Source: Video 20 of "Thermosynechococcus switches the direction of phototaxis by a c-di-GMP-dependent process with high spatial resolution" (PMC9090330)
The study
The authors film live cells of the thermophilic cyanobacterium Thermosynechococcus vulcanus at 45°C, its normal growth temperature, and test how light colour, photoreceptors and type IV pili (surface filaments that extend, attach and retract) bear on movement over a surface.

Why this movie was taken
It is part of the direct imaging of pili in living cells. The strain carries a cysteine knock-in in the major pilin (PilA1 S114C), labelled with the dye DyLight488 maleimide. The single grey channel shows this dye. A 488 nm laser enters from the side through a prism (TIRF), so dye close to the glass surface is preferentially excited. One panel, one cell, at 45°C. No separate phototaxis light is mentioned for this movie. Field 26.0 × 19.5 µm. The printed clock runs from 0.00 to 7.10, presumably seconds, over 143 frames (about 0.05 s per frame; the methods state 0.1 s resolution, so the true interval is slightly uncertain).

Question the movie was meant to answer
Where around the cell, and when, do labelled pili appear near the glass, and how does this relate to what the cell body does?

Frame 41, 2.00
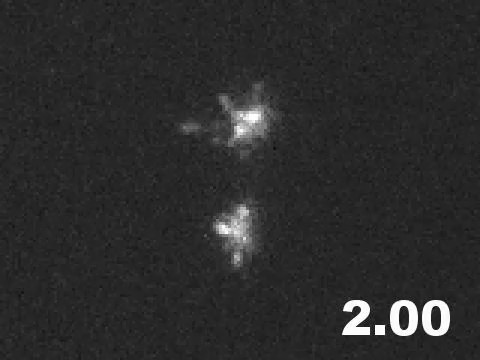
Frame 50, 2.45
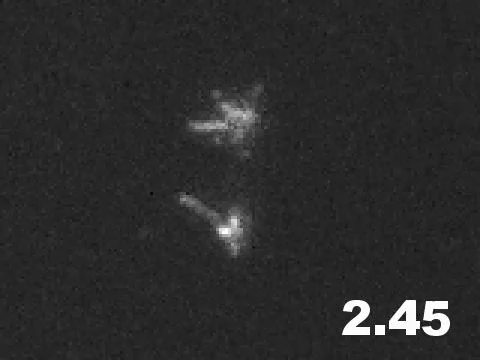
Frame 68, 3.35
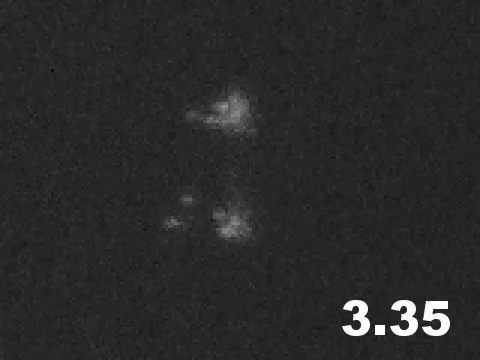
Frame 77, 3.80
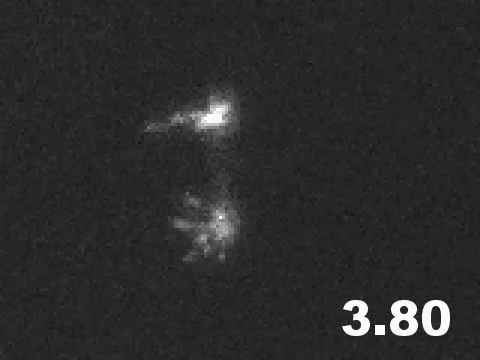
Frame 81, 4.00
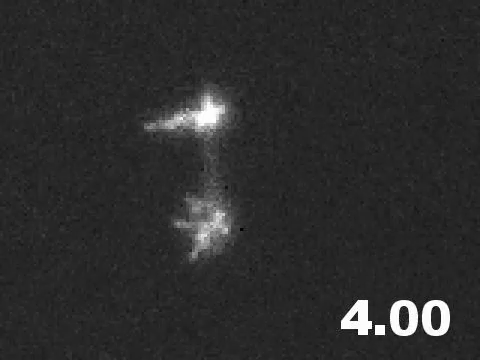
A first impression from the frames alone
A pilus tip is reeled in at working speed while the body stays still, then grips and the haul restarts. An isolated PilA1 spot slides inward about 1.6-1.7 µm at roughly 2 µm/s while its pole makes no advance. It then slows and stops, its shaft reappears, and the pole starts to move. The sliding speed resembles the speed at which the body closes on fixed tips elsewhere in the movie. If the spot is the true tip, retraction speed barely depends on whether the tip holds, so grip rather than motor activity would gate movement. The final stop suggests a switch from sliding to holding: a sticky patch, a tip adhesin engaging, or slack running out. A moving contact point on an arched filament is the main alternative.

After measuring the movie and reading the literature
Pilus tip slides inward, then grips glass
A pilus tip near the glass was drawn back towards a cyanobacterium that was not advancing, at about normal retraction speed, and then stayed put; but the cell set off slightly before the tip stopped, so there is no sign that this grip restarted the movement.

The untested part comes first. No movie here shows the whole filament and glass contact together, so friction and adhesion are inferred. The causal claim, that this tip's grip restarted the haul, came out wrong in its timing in the one event available.

The cell pulls itself sideways with pili at both ends. In mid-movie it pauses, and a spot lands ahead of the dimmer pole. The spot is real: absent at frame 50, bright at 51, tracked in every frame to 74. After a short dwell it runs inward at 2.0 um/s on a smooth path, 2.0 um in all. The top pole stands still and the dim pole recedes at 0.2-0.8 um/s. Other tips in the movie hold still, which excludes drift.

The spot looks like a pilus end: sharp outside, trailing off towards the cell, and later joined to the pole by a shaft. A moving contact point on an arched filament is less likely but not excluded.

It then stops at frame 70.5-71.25 and stays put to frame 100 while the body closes on it. That is a slide followed by a hold, seen once. Both poles, however, set off at frames 67.25-69.75, before every estimate of the stop (12 onset fits, 10 stop fits). Both poles brighten as other pili land. The haul is more simply explained by other pili.

Sliding repeats. In Video 19, under the same TIRF illumination, 7 clean tips at poles of two cells came 1.8-2.4 um nearer to poles that moved 0.28 um or less. They were picked as movers, so this gives no frequency, and none was shown to slide, hold and then haul. Two further candidates were withdrawn. Speeds ranged from 0.68 to 2.29 um/s, and one tip nearly stopped and resumed, so a single speed regardless of grip is not supported. In this movie closure during slide and haul is similar, but many pili share the haul.

The source paper holds most of this. Figure 8E prints this spot moving inward under an arrowhead, and Figure 8B gives retraction of 2.3 +/- 0.6 um/s in non-moving cells. The text calls TIRF-visible pili most probably adhered; slipping was not found in the passages read. Pilus friction in Vibrio and retraction with loss of attachment in Sulfolobus are neighbours. My search was limited.

Verdict: a real movement, mostly ordinary retraction without productive pull. The small new point, for two movies, is that a pilus end seen near the glass need not be anchored.

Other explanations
(1) Fixed tip further out, only the contact point of an arched filament moves: about 10%. For: TIRF hides raised filament. Against: nothing is visible distal to the spot, the tail is on the cell side, and the end then stays fixed for about 1.4 s. Needs whole-filament imaging, which cannot be run here.
(2) Tip retracted freely just above the glass with no contact: a version of the best explanation that cannot be separated from it; about even odds with light contact during the slide. For: speed within the free-retraction range. Against: it stays in the evanescent layer for 1 s with 0.03 um residuals.
(3) Debris carried by a pilus: about 5%. For: only a spot is seen at first. Against: sudden appearance, later the end of a visible shaft, and many similar tips in Video 19.
(4) Drift or codec artefact: under 1% (held tips in the same frames and the static spot in Video 19).
(5) For the stop alone: the body began advancing and retraction paused or slack appeared, without new adhesion: about 25%. For: the body leads the stop, and tip B in Video 19 pauses without its body moving. Against: the end stays fixed while the body closes on it.

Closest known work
Nearest: PMC9090330 (source, opened). Same: this spot in Fig 8E, and retraction without body movement at this speed in Fig 8B. Left as new: that several TIRF-visible tips move instead of staying anchored, plus one slide followed by a hold.
PMC11178785 (opened, passages; Sulfolobus): surface-attached pili retract, and cells move forward or go backward when attachment is lost. Same: retraction succeeds or fails with attachment. Differs: no sliding-tip track in the passages read.
PMC8282333 (opened, passages; V. cholerae): pili brake by friction with the surface; the cell swims and no retraction was seen.
PMC12024867 (opened, review): bead-assay retraction about 3 um/s in Thermus, comparable to Thermosynechococcus; no sliding tips in the passages read.
PMC12288463 (opened, review): grappling-hook cycles; no slipping tips in the passages read.
PMC11868832 (opened): passages not relevant.
PMC7096442 (not opened): a lead only. Skerker and Berg 2001 (not opened; cited in PMC8282333): a lead only.

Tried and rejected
Withdrawn after checking: two of nine Video 19 tips. F jumps between filaments (5.29 then -1.49 um/s); G moves AWAY from the pole it was paired with (5.38 to 9.30 um), probably belonging to the neighbouring cell, whose pole was not measured. D and I also speed up late, so their last quarters may include merging with the pole glow. The nine were chosen by eye and from tracker output as inward movers, so 7 of 7 shows that sliding happens, not how often; no unbiased held-versus-sliding fraction was made. First tracker returned nothing because of a coding fault; the corrected list mixes in body features and is not used as a count. The first static-spot control failed and was rerun. Constant sliding speed rejected. Grip-triggers-haul rejected for this event. Whole-filament imaging, graded glass and mutants cannot be run on these files.

